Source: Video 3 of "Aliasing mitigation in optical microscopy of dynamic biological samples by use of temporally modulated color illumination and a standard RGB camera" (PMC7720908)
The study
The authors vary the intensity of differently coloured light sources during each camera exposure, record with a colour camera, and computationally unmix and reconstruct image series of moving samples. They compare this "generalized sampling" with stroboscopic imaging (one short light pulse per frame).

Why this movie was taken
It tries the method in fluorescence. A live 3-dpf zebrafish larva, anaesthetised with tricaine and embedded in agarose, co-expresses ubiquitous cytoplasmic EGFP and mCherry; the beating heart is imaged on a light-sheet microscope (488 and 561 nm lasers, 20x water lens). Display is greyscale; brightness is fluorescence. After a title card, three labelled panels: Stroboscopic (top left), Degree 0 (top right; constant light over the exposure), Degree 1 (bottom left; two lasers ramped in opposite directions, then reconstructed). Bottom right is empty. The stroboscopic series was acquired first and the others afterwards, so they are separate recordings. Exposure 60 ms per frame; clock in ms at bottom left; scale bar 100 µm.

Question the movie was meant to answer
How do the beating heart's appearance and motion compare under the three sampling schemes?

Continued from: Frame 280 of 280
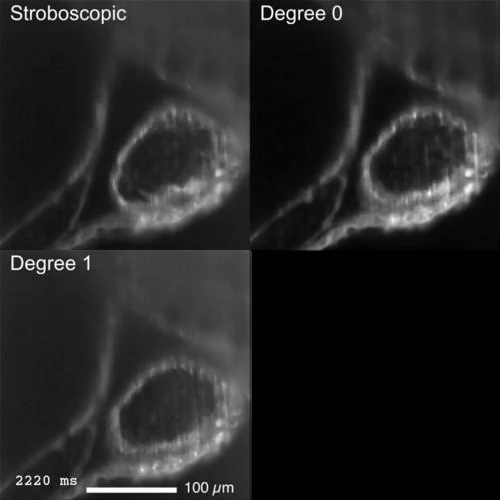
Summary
The zebrafish heart works as a rhythmic pump. In hearts of this age, pacemaker cells excite coupled cardiomyocytes, which shorten to expel blood and then relax as the chamber refills. Here one chamber, possibly the ventricle, repeats a steady cycle through each 2280 ms recording: about 365 ms (2.74 beats per second) in the stroboscopic and Degree 0 series, and about 373 ms (2.68) in Degree 1. The rate is close to the 147 beats per minute reported for 3-day larvae at 22 °C (PMC2291041).

Starting from a broad lumen, the upper wall moves inward about 10-15 µm and the lumen section shrinks by about 28%. The chamber is narrowest near 260, 185 and 120 ms in the stroboscopic, Degree 0 and Degree 1 series. Much of the outer wall springs back within about 60 ms, then the lumen widens more slowly, fitting recoil followed by filling. On the thick side the lumen-facing cells move about 7 µm each beat, while the outer layer, probably body wall, stays still. Near the moment the chamber is broadest, the pericardial sheet swings 3-5 µm toward it. Blood flow, electrical activity and the other chamber's beat were not resolved.

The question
The movie answers partly. Wall motion and the free-end flap agree across schemes once phases are matched (frames 57-89, 121-153, 185-217), and the 2% rate difference is more likely the heart's than the method's. Stroboscopic light catches ragged wall detail and a passing elongated body. Degree 0 gives smooth, high-contrast tissue, yet the chamber edge stays fairly crisp, so averaging costs little visible detail here; brightness and contrast are scaled differently between series and cannot be compared. Degree 1 keeps the motion, but adds dark patches along the wall (frame 179) and a doubled wall during recoil (frame 189), probably reconstruction errors. The side-by-side panels (frames 243-280) run at different cardiac phases, so same-time differences are not sampling effects alone. With about six samples per beat and no faster reference, the movie cannot show which scheme is most faithful.

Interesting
1. An inner layer lifts off the free end on repeated beats in all three series, with a dark pocket behind it. It may be endocardium buckling over cardiac jelly, a valve leaflet or a fold. I am fairly sure the structure is real, but unsure what it is. Endocardial and myocardial reporters with a hyaluronan sensor, in phase-matched z-stacks, would tell.

2. The pericardial sheet facing the heart pulses toward it once per beat, near the imaged chamber's broadest phase (frames 53, 59, 122). The unseen chamber may be emptying then and drawing the sheet in, which would fit an atrium filling a ventricle. The motion is certain; the cause is a guess. Imaging both chambers in the same plane with chamber-specific myocardial reporters would test it.

3. The upper wall recoils before the free end (frames 125 and 153). Cardiomyocytes may activate or relax at different times, or the heart may twist through the light sheet. Confidence is low at 60 ms sampling. Voltage or calcium imaging above 200 frames per second, with 3D wall tracking, would separate these.

